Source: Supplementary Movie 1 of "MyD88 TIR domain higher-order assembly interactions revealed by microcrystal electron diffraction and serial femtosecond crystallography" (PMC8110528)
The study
MAL and MyD88 are adaptor proteins in Toll-like receptor signalling. Earlier work found that the TIR domain of MAL makes purified MyD88 TIR domain assemble into microcrystals. The authors study the structure of these microcrystals and how they form.

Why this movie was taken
It is a crystal growth assay with purified proteins in a buffer-filled imaging well; there are no cells. Short seeds were made by incubating GFP-tagged MAL TIR with an excess of MyD88 TIR for 20 min, washed three times to remove free MAL, diluted, and put in fresh MyD88 TIR (95 µM stock, not fluorescently tagged). The plate was spun and imaged at 30 °C on an inverted microscope (40x objective, 1.5x extra magnification). Single panel: grey is differential interference contrast (DIC), which shows objects whether or not they are labelled; green is GFP fluorescence, reporting GFP-MAL TIR. Scale bar 10 µm. There are 8 frames; the time interval is not given and no clock is printed.

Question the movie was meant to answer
What happens to the seeds over time when they are supplied with MyD88 TIR, and where on each seed does any change occur?

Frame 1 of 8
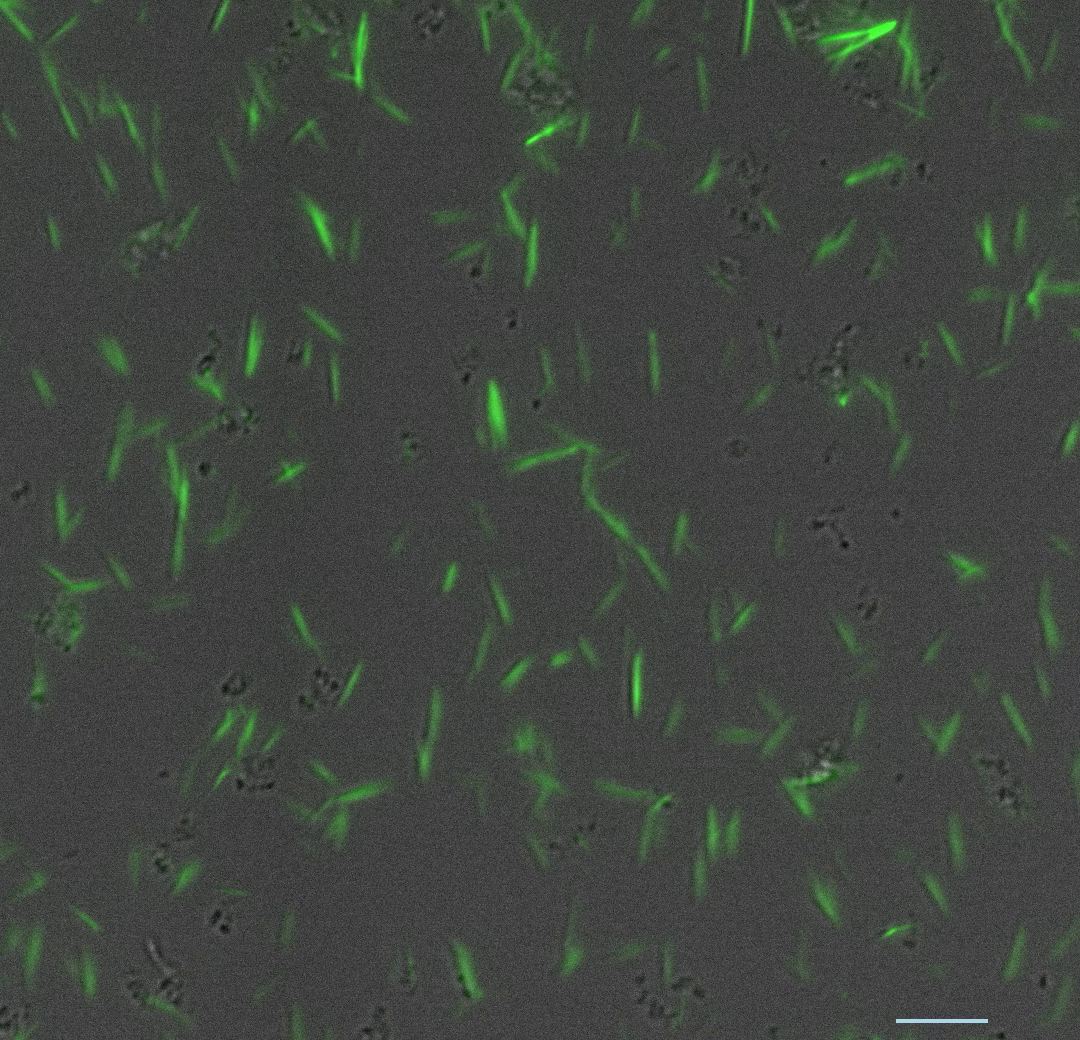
In this cell-free system, two Toll-like receptor adaptors are reduced to their TIR domains, the modules that bind one another to relay the signal. In cells, activated receptors such as TLR4 recruit MAL, which brings in MyD88, and MyD88 then gathers downstream kinases. TIR domains probably work here by templating: an ordered MAL cluster offers a surface on which MyD88 TIR can stack, bypassing the slow step of nucleation. Each seed was built from GFP-MAL TIR plus excess MyD88 TIR, so it is probably a mixed assembly, and GFP marks where MAL sits.

The MyD88 TIR now supplied is untagged. Material it adds should therefore appear as GFP-poor crystal in DIC, beyond the labelled seed. Growth at one end, both ends or along the sides would show which faces accept subunits, and one-ended growth would suggest a polar lattice.

At present the seeds are separate, tapered rods, mostly about 4–7 µm long, with some joined in chains or V-shaped clusters. GFP runs along their length, and no clear unlabelled extension protrudes from their ends. Brighter rods may be thicker or bundled, though focus also contributes. The granular clumps with little GFP are probably disordered protein aggregate.

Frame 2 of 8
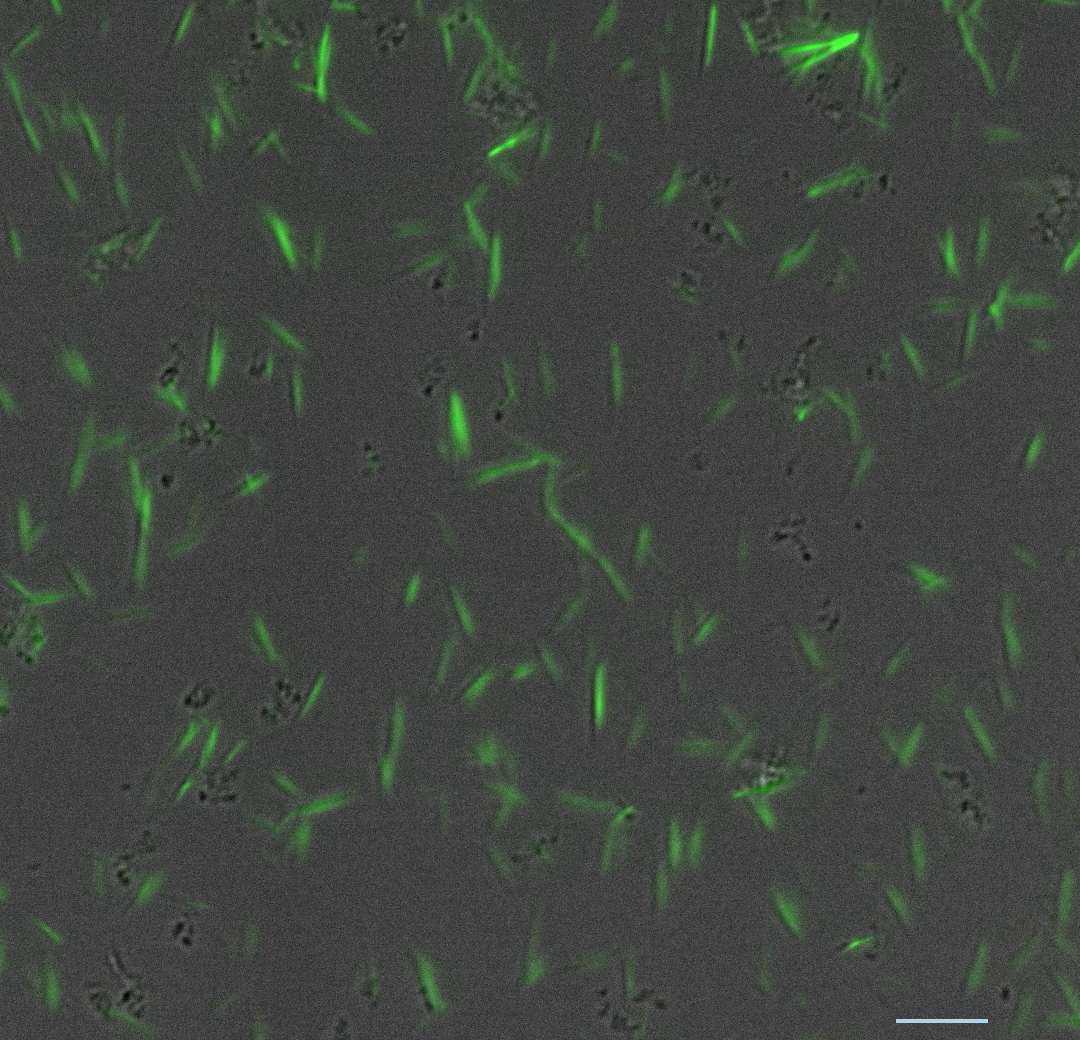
Untagged MyD88 TIR is probably beginning to add to the tips of several seeds. The clearest candidates are the small cross-shaped seed, where a thin, GFP-poor line visible in DIC now runs from one arm beyond the labelled part, and the bright rod in the lower centre, whose lower tip has a new dark line. A similar short line leaves the lower tip of a bright rod near the upper centre. Each gain is only about 1–2 µm and barely above background, so it is too early to call growth one-ended.

The seeds keep the same GFP length, shape and chain or V-shaped contacts, and GFP dims by only about 6% on a typical seed, a loss small enough for bleaching or focus. The labelled MAL TIR therefore appears to stay in place, with no sign that seeds dissolve or that GFP spreads into new material. If the lines are growth, MyD88 TIR is extending the lattice without more MAL, as templating predicts. Seeds and clumps shift together, which reflects field drift rather than seed movement.

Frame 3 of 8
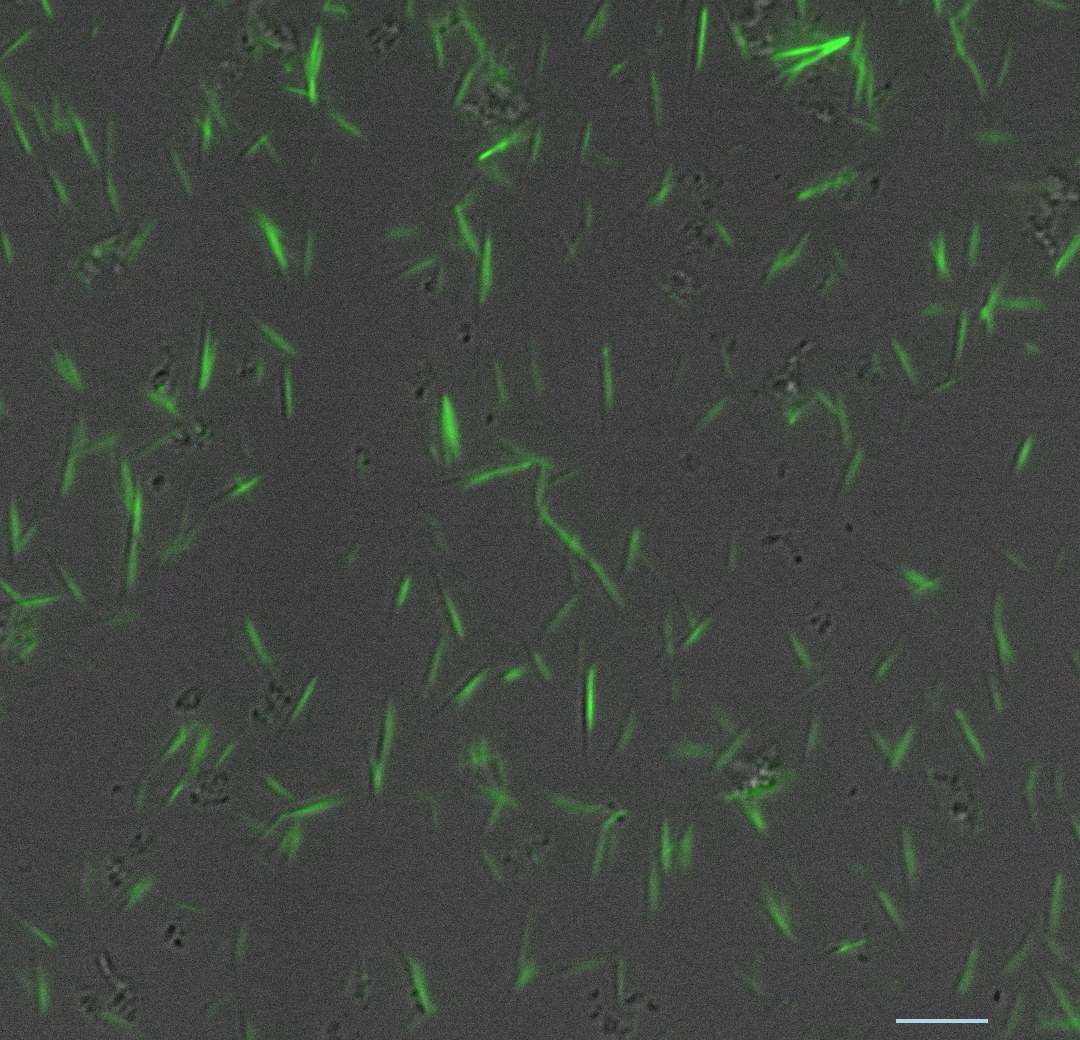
MyD88 TIR is now clearly adding to the ends of several seeds, turning the tentative lines of the last frame into thin, GFP-poor extensions about 3–4 µm long. The line from the cross-shaped seed is more distinct. New ones run from the upper tip of the bright rod left of centre and from the free end of the long central chain, each roughly in line with its seed. The GFP outlines look slightly crisper, so better focus may reveal some of this, but it would not easily explain extensions reaching this far beyond the labelled tips.

The GFP-labelled segments have not lengthened or obviously faded, so MAL TIR stays in the seed while new subunits probably join the exposed MyD88 lattice. The extensions are narrow, and the flanks show no clear thickening, which suggests that the tips accept subunits far more readily. The bright rod and cross-shaped seed extend mainly from one end, hinting at a polar lattice, but many seeds still show no clear growth.

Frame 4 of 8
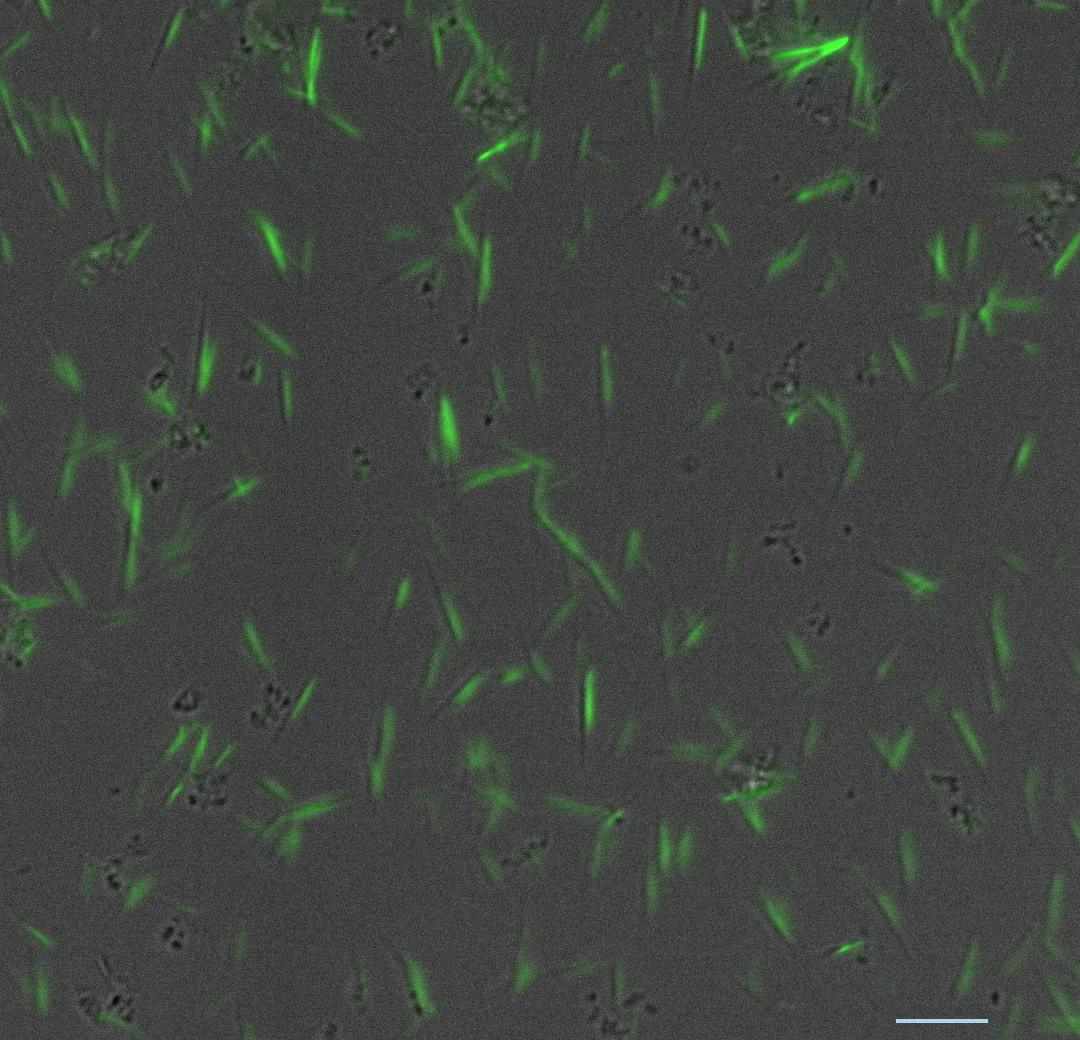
MyD88 TIR keeps adding to seed ends, and more seeds now carry a GFP-poor extension. The line above the bright rod left of centre reaches farther, and the one from the cross-shaped seed is longer. Thin tails also project from rods in the lower centre and from the X-shaped seed right of centre. GFP outlines are slightly softer here, so sharper focus cannot explain the gain, although the chain's extension has become harder to see, probably because of focus.

Most clear tails leave one end, but they point in different directions across the field, which argues against flow or drift drawing material out. A polar lattice, with one end accepting subunits faster, would fit, although a short or out-of-focus extension at the other end could be missed. The tails stay narrow and the GFP segments keep their length, so incoming MyD88 TIR probably docks on the newly formed MyD88 tip without needing MAL there.

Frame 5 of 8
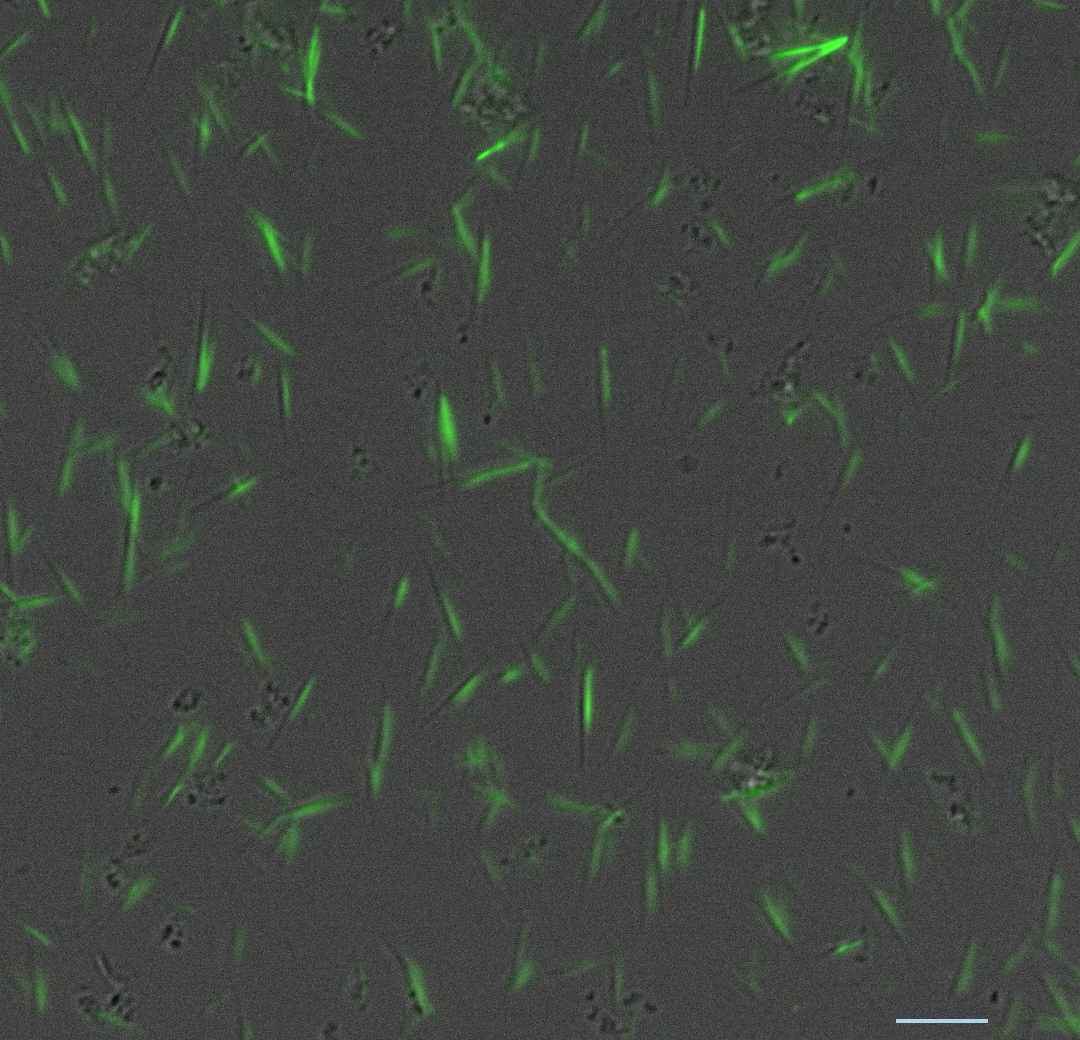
MyD88 TIR continues to add at the seed tips, and the extensions are now long enough to rival their seeds. The free end of the central chain again shows its GFP-poor line clearly, now reaching about 5 µm outward, so its faintness last frame was probably focus rather than disassembly. The tail of the cross-shaped seed is longer, and clear tails now leave the short rods below the chain and several seeds farther right. GFP is slightly crisper here, so some of the gain in visibility may be focus.

Each tail continues its seed's axis, as expected if new subunits copy the seed's lattice. One bright rod in the lower centre carries a strong tail below. The fainter line above it sits off its axis and belongs to a small, weakly labelled seed that has been there since frame 1, so this rod is not evidence for growth at both ends. Most visible growth is still one-sided. The tails remain thin, the GFP segments keep their length and the tails carry no GFP above background, so growth is still advancing without detectable MAL TIR transfer.

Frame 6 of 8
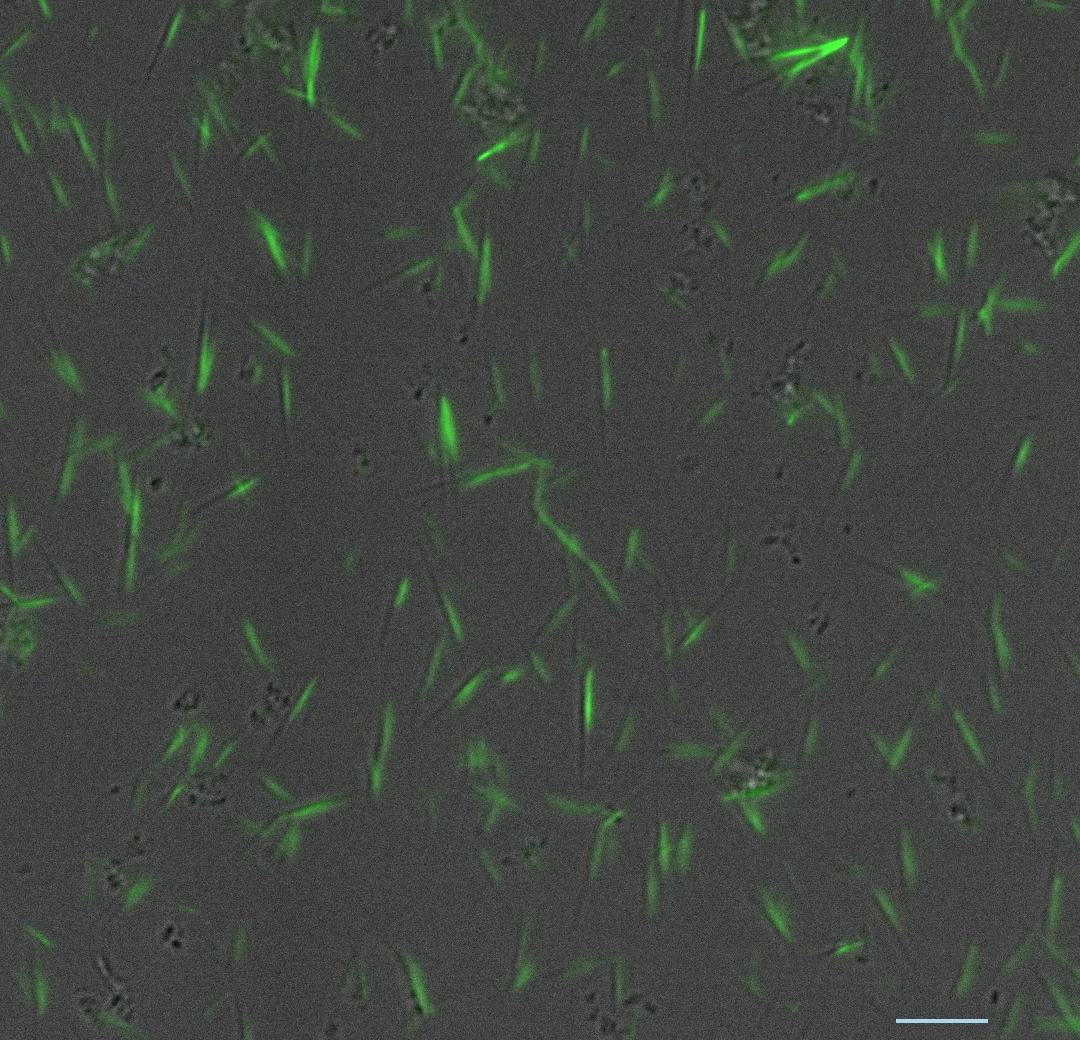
MyD88 TIR keeps adding to the same tips, and most tails gain roughly another micrometre or less. The strong tail below the bright rod in the lower centre reaches about 1 µm farther, the lines from the cross-shaped seed and the chain's free end also advance, and one of the two short rods below the chain lengthens clearly while the other barely changes. Gains much like those of the earlier intervals suggest that free MyD88 TIR has not run out, although a rate cannot be given without the frame interval.

Nearly all traceable tails start at a labelled seed, with no clear free-standing unlabelled crystals in the open buffer. MyD88 TIR therefore probably nucleates poorly by itself here and relies on a preformed lattice. That fits other work in which MyD88 TIR alone assembled slowly after a lag, and a small amount of dimerised TLR2 TIR sped it up strongly (PMC13276377). The weakly labelled seed above the lower-centre rod now has a GFP-poor line of its own. The labelled segments remain unchanged.

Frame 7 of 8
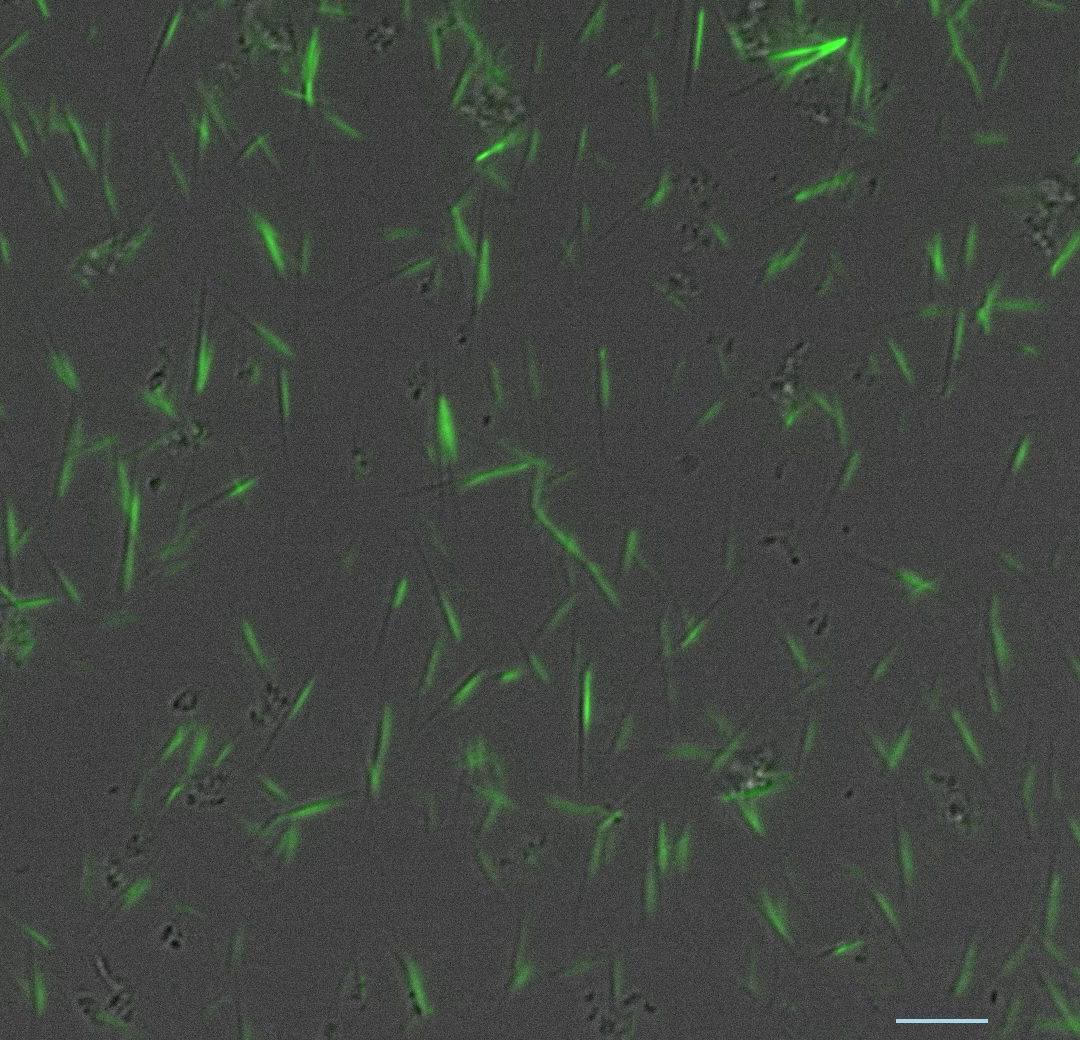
MyD88 TIR is still being added at the seed tips, at much the same pace per frame as before. The tail of the bright rod left of centre reaches about 1 µm farther, while the one from the chain's free end gains less. A rod above the centre carries a thin line clearly longer than its labelled part, although slightly better focus probably accounts for some of the gain. Assembly has therefore not visibly stalled, and free MyD88 TIR is probably still above the level needed for growth.

The clearest tails remain one-sided, but a bright rod near the upper centre has lines at both ends. Its upper line is now several micrometres long, whereas the lower one, present since frame 2, has stayed near 2–3 µm and ends beside a debris clump. This could be a slow second end, a tail stopped by the debris, or overlapping crystals of opposite orientation, so strict one-endedness is not proven. The GFP segments keep their length and the tails stay thin and GFP-poor, so the newest lattice is now many subunits away from the MAL-containing seed, further evidence that MyD88 propagates its own order once started.

